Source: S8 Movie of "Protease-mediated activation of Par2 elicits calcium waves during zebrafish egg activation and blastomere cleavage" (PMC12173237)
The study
The authors use protease inhibitors, zebrafish mutants and calcium imaging to test whether serine proteases and Par2a, a cell-surface receptor that proteases can switch on, have a role in egg activation and the first cell divisions.

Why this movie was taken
It compares calcium during early blastomere cleavage in a wild-type embryo (left, "WT") and an embryo from a par2a mutant mother (right, "par2a-/- mild"). "Mild" is the authors' grading of clutches from different mutant mothers; the other class is "severe". Both embryos carry GCaMP6s, a calcium sensor made in the egg and brighter when calcium rises. Colours are false colours for brightness: black and blue are low, then cyan, green, yellow and red, with white highest (scale bar 210 to 1225). Eggs were naturally fertilized, removed from the chorion and filmed by light-sheet microscopy; the matching figure shows the animal pole. The printed clock runs from 0.0 to 59.5 min, about 0.5 min per frame; it is probably not time since fertilization. Scale bar 200 µm.

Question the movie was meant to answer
Where, when and how strongly does calcium change during early cell divisions, and does this differ between the two embryos?

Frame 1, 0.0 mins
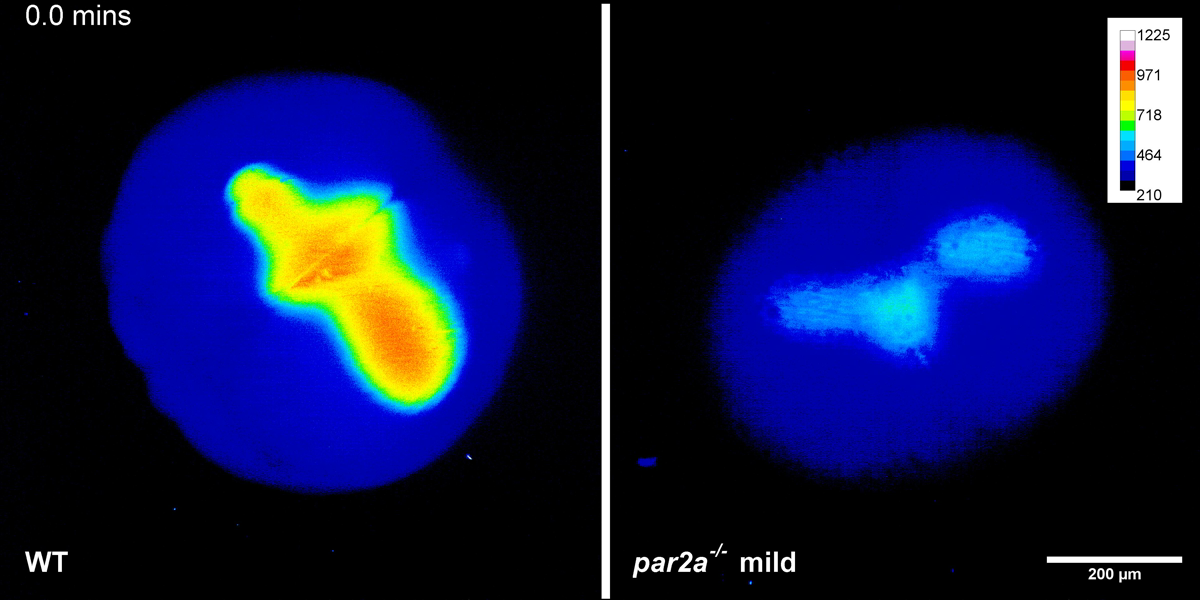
These are two cleaving zebrafish embryos, each a cap of cytoplasm dividing on top of a large yolk cell. With little zygotic transcription yet, the divisions run on maternal supplies, so a mother lacking Par2a can affect her embryos from fertilization onward. In other zebrafish work, calcium released from the endoplasmic reticulum through IP3 receptors rises locally as each furrow is positioned, extends, deepens and zips its daughter membranes together. Protease-activated receptors usually signal through G proteins to IP3 (PMC12176225), so the movie asks whether losing Par2a weakens or misplaces these rises.

Both embryos already have calcium raised in a restricted central band, while the surrounding cytoplasm stays low. In wild type, a strong band with a wider middle reads about 700 to 900, and a fine straight line across that middle is probably the first furrow. The arms on either side may mark second-cleavage furrows forming at right angles to it, though no cell outlines confirm this. The mutant's band is weaker, about 450 to 570, narrower and offset between its two halves.

The low surroundings fall in the same brightness step in both, so there is no gross difference in background. That step is wide and may include camera offset, so sensor amount, depth and division phase could still differ. One frame cannot separate a weaker signal from a different moment in the cycle.

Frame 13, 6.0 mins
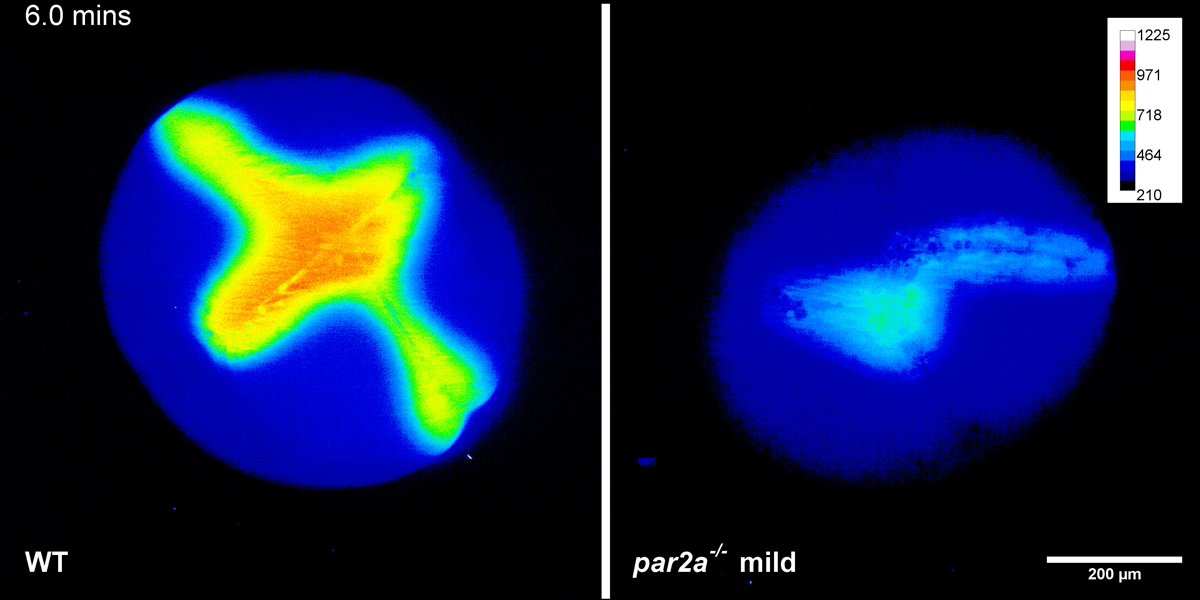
Both embryos are sending calcium out along their furrows in repeated local pulses, probably bursts of store release and re-uptake. In wild type the two opposite arms are out of step: one is strong at the start, the other by 1 min. Both then narrow by 3 min, one falling almost to background near the centre while its tip stays high, and they partly recover at different times. Meanwhile they reach the blastodisc margin, where one end becomes notched, as expected if a furrow is ingressing there. From 4 min calcium also spreads along the line of the presumed first furrow, making a cross; this supports the right-angled furrow reading and may reflect renewed deepening or membrane joining there.

The mutant's arms also fade around 3 min and return, one reaching the margin, so pulsing and outward spread persist. Its signal stays near 450 to 620, with no clear crossing arm. Since it remains weaker through a fall and recovery, a momentary phase difference is a less likely explanation, though sensor amount could still contribute.

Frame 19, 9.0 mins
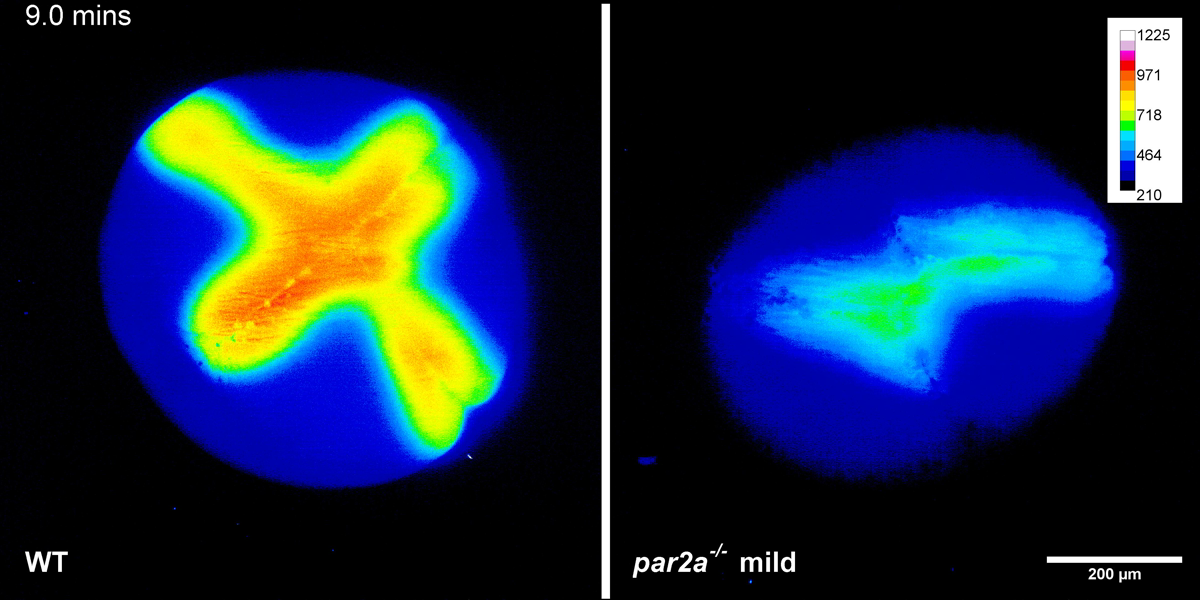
Calcium release in wild type is becoming more sustained along both furrow axes. The arm that had a narrow, dim neck near the centre refills within half a minute and stays near 800 to 900; the opposite arm dips briefly around 7 min and recovers by 8 min. The crossing arm also lengthens and broadens at both ends, and one tip becomes lobed, as might occur if membranes are separating there. Release now probably outpaces re-uptake along the second furrows while the first furrow is still active.

The mutant's signal flickers but climbs to about 600 to 650 along a broader band, with a strong line along one arm, so its furrow release is strengthening too. Each half flares at a sharp central edge, forming short spurs in opposite directions. That edge is probably the first-cleavage boundary between two blastomeres, which would explain the offset. Crossing-arm calcium is therefore present but limited, and the amplitude gap persists.

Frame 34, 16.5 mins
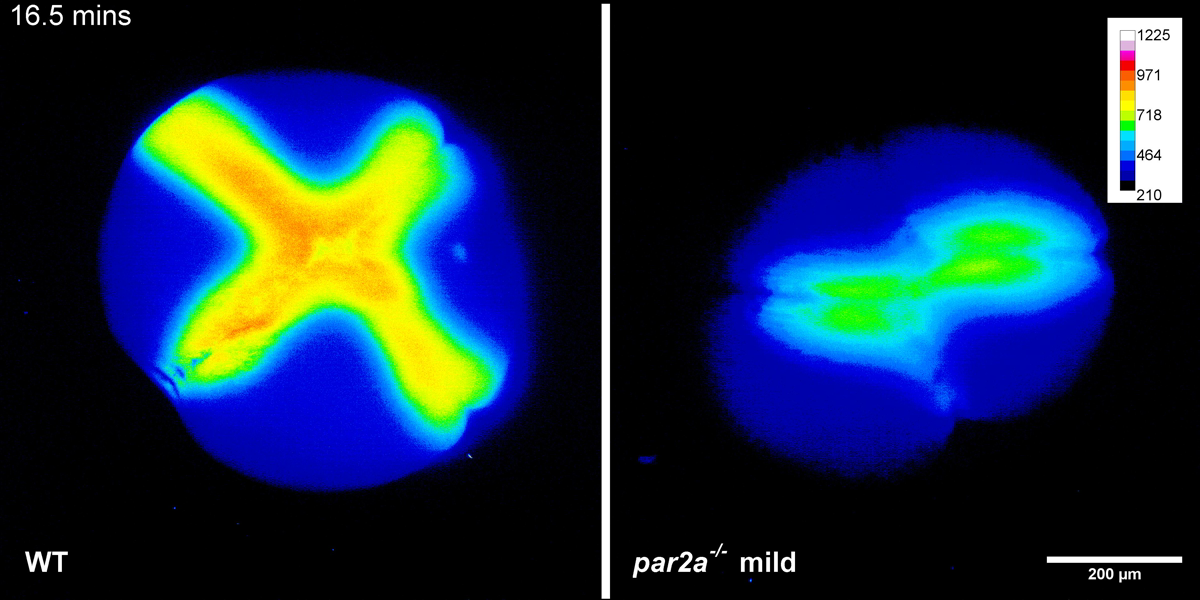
Both embryos keep calcium high beside their furrows as the blastomeres separate, but first-furrow release is only transient in the mutant. Its second-furrow arms resolve by 11.5 min into paired strips along a dimmer line, and the margin is indented at both ends by 16.5 min. This supports the furrow reading: calcium probably stays high in the cytoplasm on either side of new daughter membranes, with little sensor in the cleft between.

One mutant spur along the presumed first-cleavage boundary reaches the margin around 13 min, so crossing release was less limited than I suggested. It then shrinks to a faint remnant as a deep notch forms there, and the opposite spur recedes too. Re-uptake probably overtakes release locally, although tissue sinking from the imaging plane could contribute.

Wild type holds all four arms, easing slightly to about 750 to 900. One crossing arm reaches the margin by 15 min, where the surface flattens and folds. The mutant peaks near 700, so the gap narrows but persists.

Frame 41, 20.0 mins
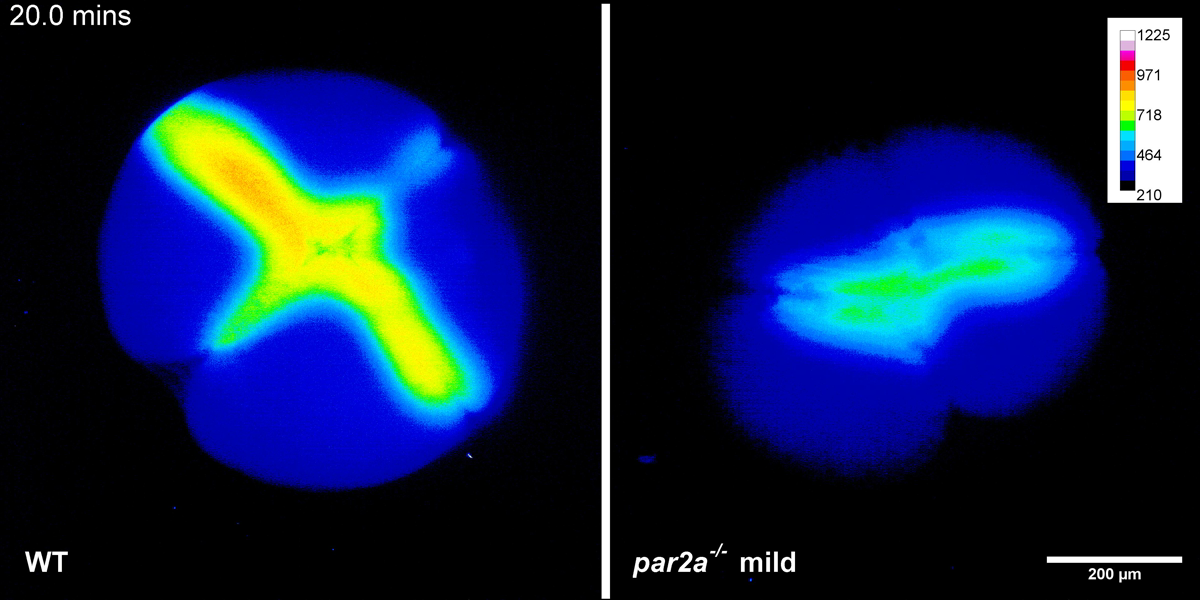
Wild type is now shutting off calcium along its presumed first furrow while keeping it high along the second. Both crossing arms change little until about 18 min, then collapse within two minutes. One drops from about 600 to 400 over its outer part, leaving a sharp edge near the centre; the other thins to a wedge as the margin beside it cuts into a deep notch between blastomeres. The second-furrow arms stay near 730 to 840, so re-uptake probably overtakes release furrow by furrow rather than across the whole embryo. Tissue moving out of the imaging plane could add to the loss at the notch. One blastomere also fires a small spot away from both furrows, reaching about 450 at 17 min and 480 at 18.5 before fading; local stores there are probably becoming excitable, but release does not yet spread.

This corrects my contrast: first-furrow release is transient in wild type too, and the mutant simply lost it earlier. The mutant is now also losing second-furrow calcium, its paired strips easing from about 660 to 600 and pulling back from the margin. Its signal is therefore weaker and declining sooner, though a difference in division stage could explain the timing.

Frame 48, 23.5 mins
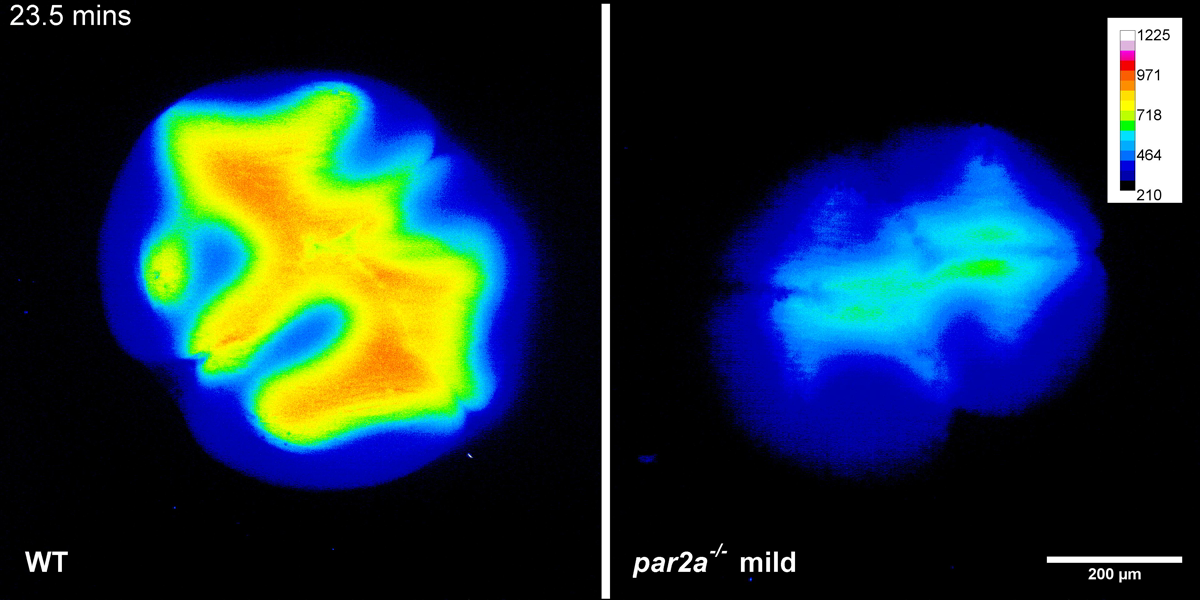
Wild type is starting its third cleavage: each of its four blastomeres switches on a new calcium domain running roughly parallel to the first furrow. One begins by 20.5 min as an isolated spot that reaches about 750 within one frame, then fuses with the nearby second-furrow band by 21 min, when a neighbouring cell lights a weaker spot. By 22 min all four cells have branches. Release this abrupt and local fits a furrow-positioning signal, probably self-amplifying IP3-receptor opening midway between spindle poles not seen here. One branch later breaks, leaving an active tip at the margin, so release still flickers.

One old first-furrow arm recovers to about 800, so what I called shut-off there was partly a lull.

The mutant starts branching at nearly the same time, in similar places, but its branches are diffuse and mostly reach only 400 to 500. A stage difference now explains its weakness poorly: timing and placement look largely preserved, while amplitude is low.

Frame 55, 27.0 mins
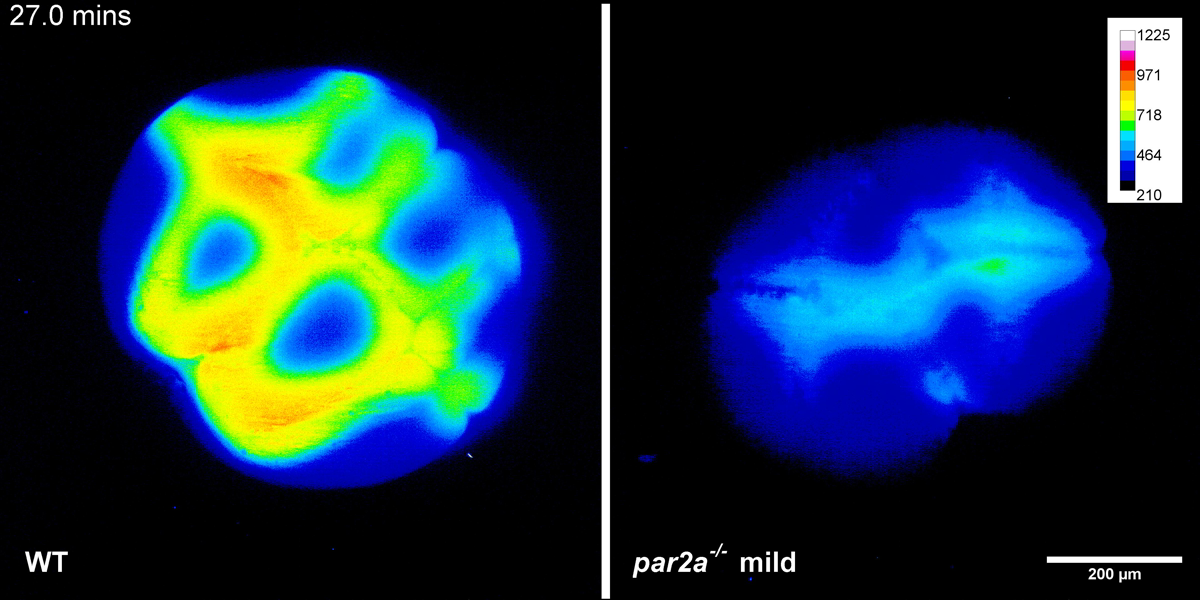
Wild type is joining its old and new furrow signals into rings. By 24 min the broken branch has reconnected at the margin, and by 24.5 min two neighbouring low-calcium cores are enclosed between the first furrow, the second-furrow band and the third-cleavage branches. These are probably the interiors of the future inner daughters. One core floods to about 650 to 700 at 24.5 to 25 min, then drops below 500 by 26 min, so release can briefly invade a cell's interior before re-uptake confines it to the furrows. The other two blastomeres lose calcium from about 25 min while their outlines become lobed, but active strips persist between their dim cores.

The mutant's third-cleavage branches nearly vanish together at 24 to 25 min, then partly return from 25.5 min, one clearly and others faintly. Third-furrow release is therefore started but poorly sustained, perhaps because each pulse recruits too little store release. Its second-furrow band also eases to about 550 to 590, while a patch beside the first-furrow notch becomes isolated.

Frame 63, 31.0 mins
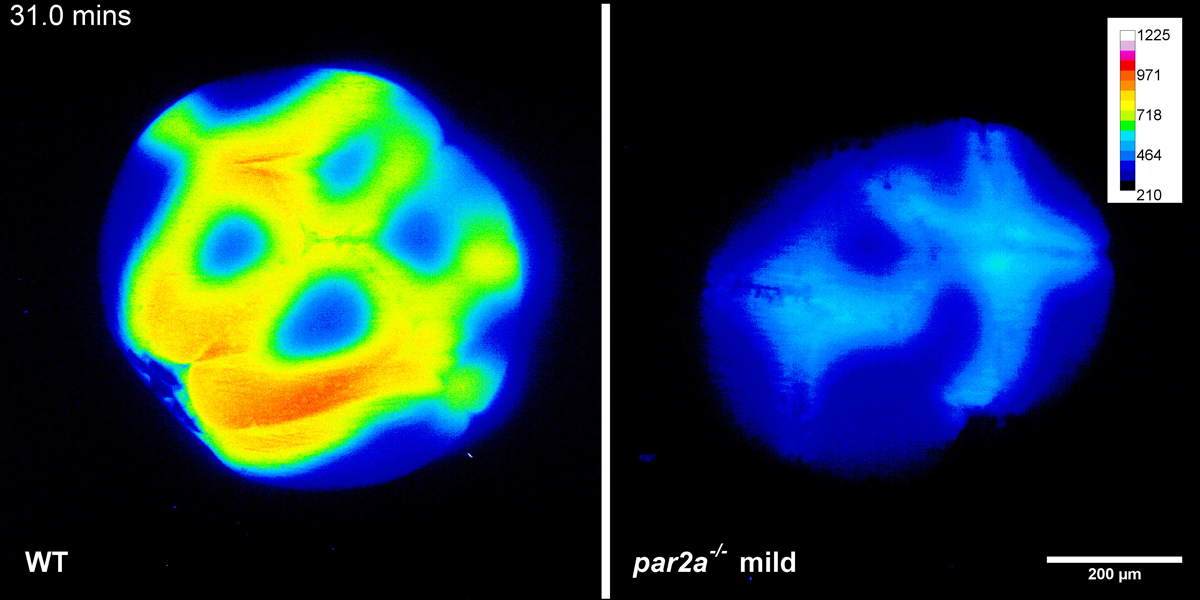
The mutant is restarting third-cleavage calcium release and now draws much the same layout as wild type, but at low strength. From 29 min a branch extends from its second-furrow band, curves around a low-calcium core and joins the isolated patch beside the first-furrow notch by 29.5 min. It thins at 30.5 min and is restored by 31 min. Across the band, another branch reaches the margin as paired strips, suggesting that new daughter membranes are separating. An arc, probably the opposite first-furrow arm, partly encloses a second core. "Poorly sustained" was therefore too strong: release recovers in pulses, though branches stay near 450 to 520. Positioning cues seem largely intact, while each pulse probably recruits less store release.

Wild type strengthens its rings instead: one second-furrow strip climbs to about 900 to 950, and the two blastomeres that had dimmed rebuild release between their cores, with a marginal spot reaching about 750.

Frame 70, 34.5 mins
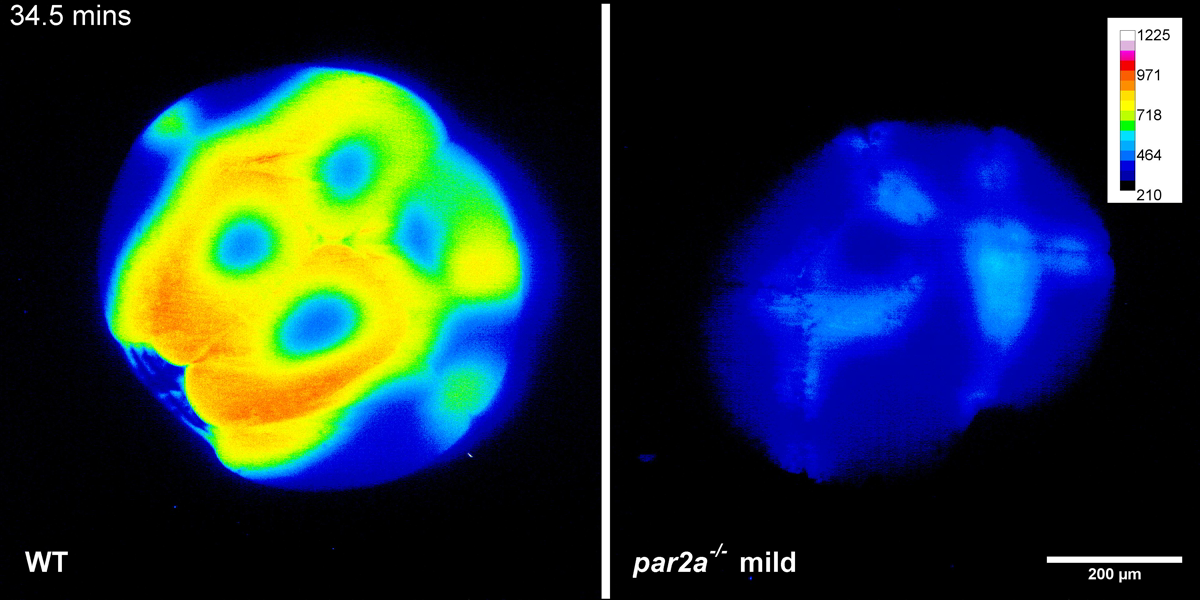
The mutant completes one more round of third-furrow release, then shuts most of it down. Its branches dip at 31.5 min, and by 32 min calcium closes around one low-calcium core, but that ring reopens. By 33.5 min two branches reach the margin, one as paired strips. From 34 min the links thin, and by 34.5 only separate islands remain, at about 400 to 520. The strongest island sits where the second and third furrows cross and is elongated along the third, so inner third-furrow release outlasts most second-furrow release there. Small notches at the margin where these branches ended suggest that the third furrows are ingressing despite weak calcium. An end-of-cleavage lull could also explain the fall.

Wild type keeps its rings at about 750 to 900. One core floods to roughly 590 at 31.5 min and clears gradually to about 500 by 33, so re-uptake in its interiors still wins, though more slowly than at 25-26 min. A marginal spot at the end of a third-cleavage branch strengthens with its neighbouring cytoplasm. Both ends of the second furrow, in contrast, lose their links to active tips at the margin. Wild type is therefore trimming its older furrow locally, whereas the mutant loses calcium widely.

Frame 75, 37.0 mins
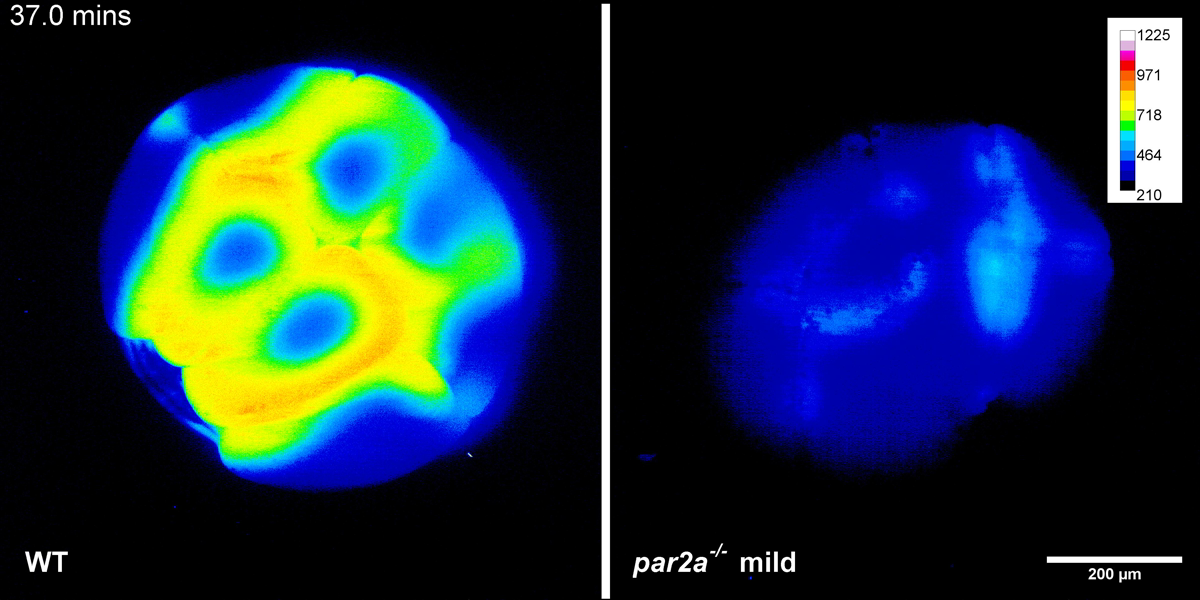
Both embryos are winding down this round of furrow calcium, but unevenly and in pulses. In wild type the band along the furrows eases from about 900 to 750-850, and the low-calcium cores widen. One core opens to the margin as cytoplasm beside it falls from about 650 to below 500. The outer end of one second furrow reaches toward its fading marginal tip at 36 min, retracts at 36.5 and extends again at 37, swinging between about 700 and 410, so release there probably fires about once a minute, close to the sampling limit. A new notch forms where a calcium-rich band meets the margin, consistent with furrow ingression.

The mutant had not simply shut off third-furrow release, as I suggested. A branch in one half recovers at 36 min and fades, while a marginal patch in the other half dims at 36 min, then returns and links to the central island by 37. These opposite phases argue against illumination flicker. In the first half, second-furrow calcium thins to a strip. In the other, the outer second-furrow arm almost disappears while the island holds about 500-525 along the third-furrow line, so the newer furrow now keeps most of the remaining release.

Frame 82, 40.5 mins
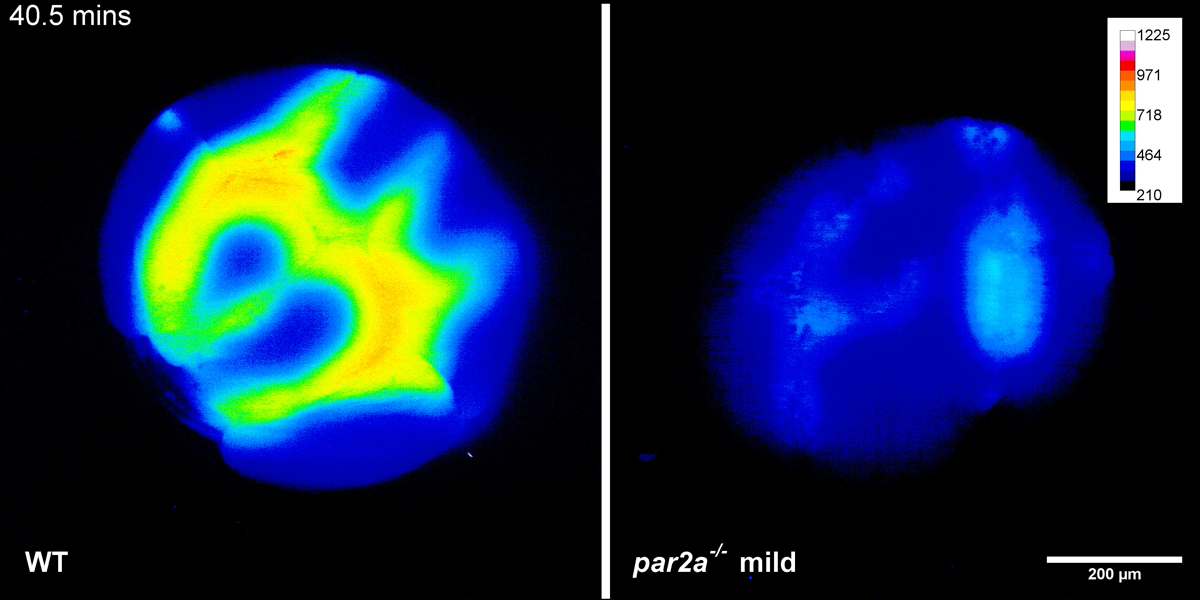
Wild type is withdrawing calcium from the blastodisc margin toward the centre, where its older furrows meet. Three rings open outward in turn: the core nearest the notched margin loses its outer wall by about 39 min, and by 40.5 min another has spread into the outer cytoplasm as the strip beside it thins. Marginal branches fall from about 650-700 to 450-500, while the central bands still hold 700-840.

This gradual loss over three minutes contrasts with the abrupt onset of the third-cleavage domains, suggesting re-uptake slowly overtaking weakening release. The cores also darken while the embryo's outline barely changes, so the margin sinking out of focus is an unlikely sole cause. Third cleavage began about 20 min ago, so this may be the lull before the fourth, but no new furrow domain has appeared.

The mutant keeps about 505-535 in the island on its inner third furrow, which lengthens along that furrow even as its link to the marginal spot breaks within half a minute. That spot re-fires near 40 min, and the other half flickers around 400-450, so weak pulsing continues. Third-furrow release in this half is therefore weak but lasting.

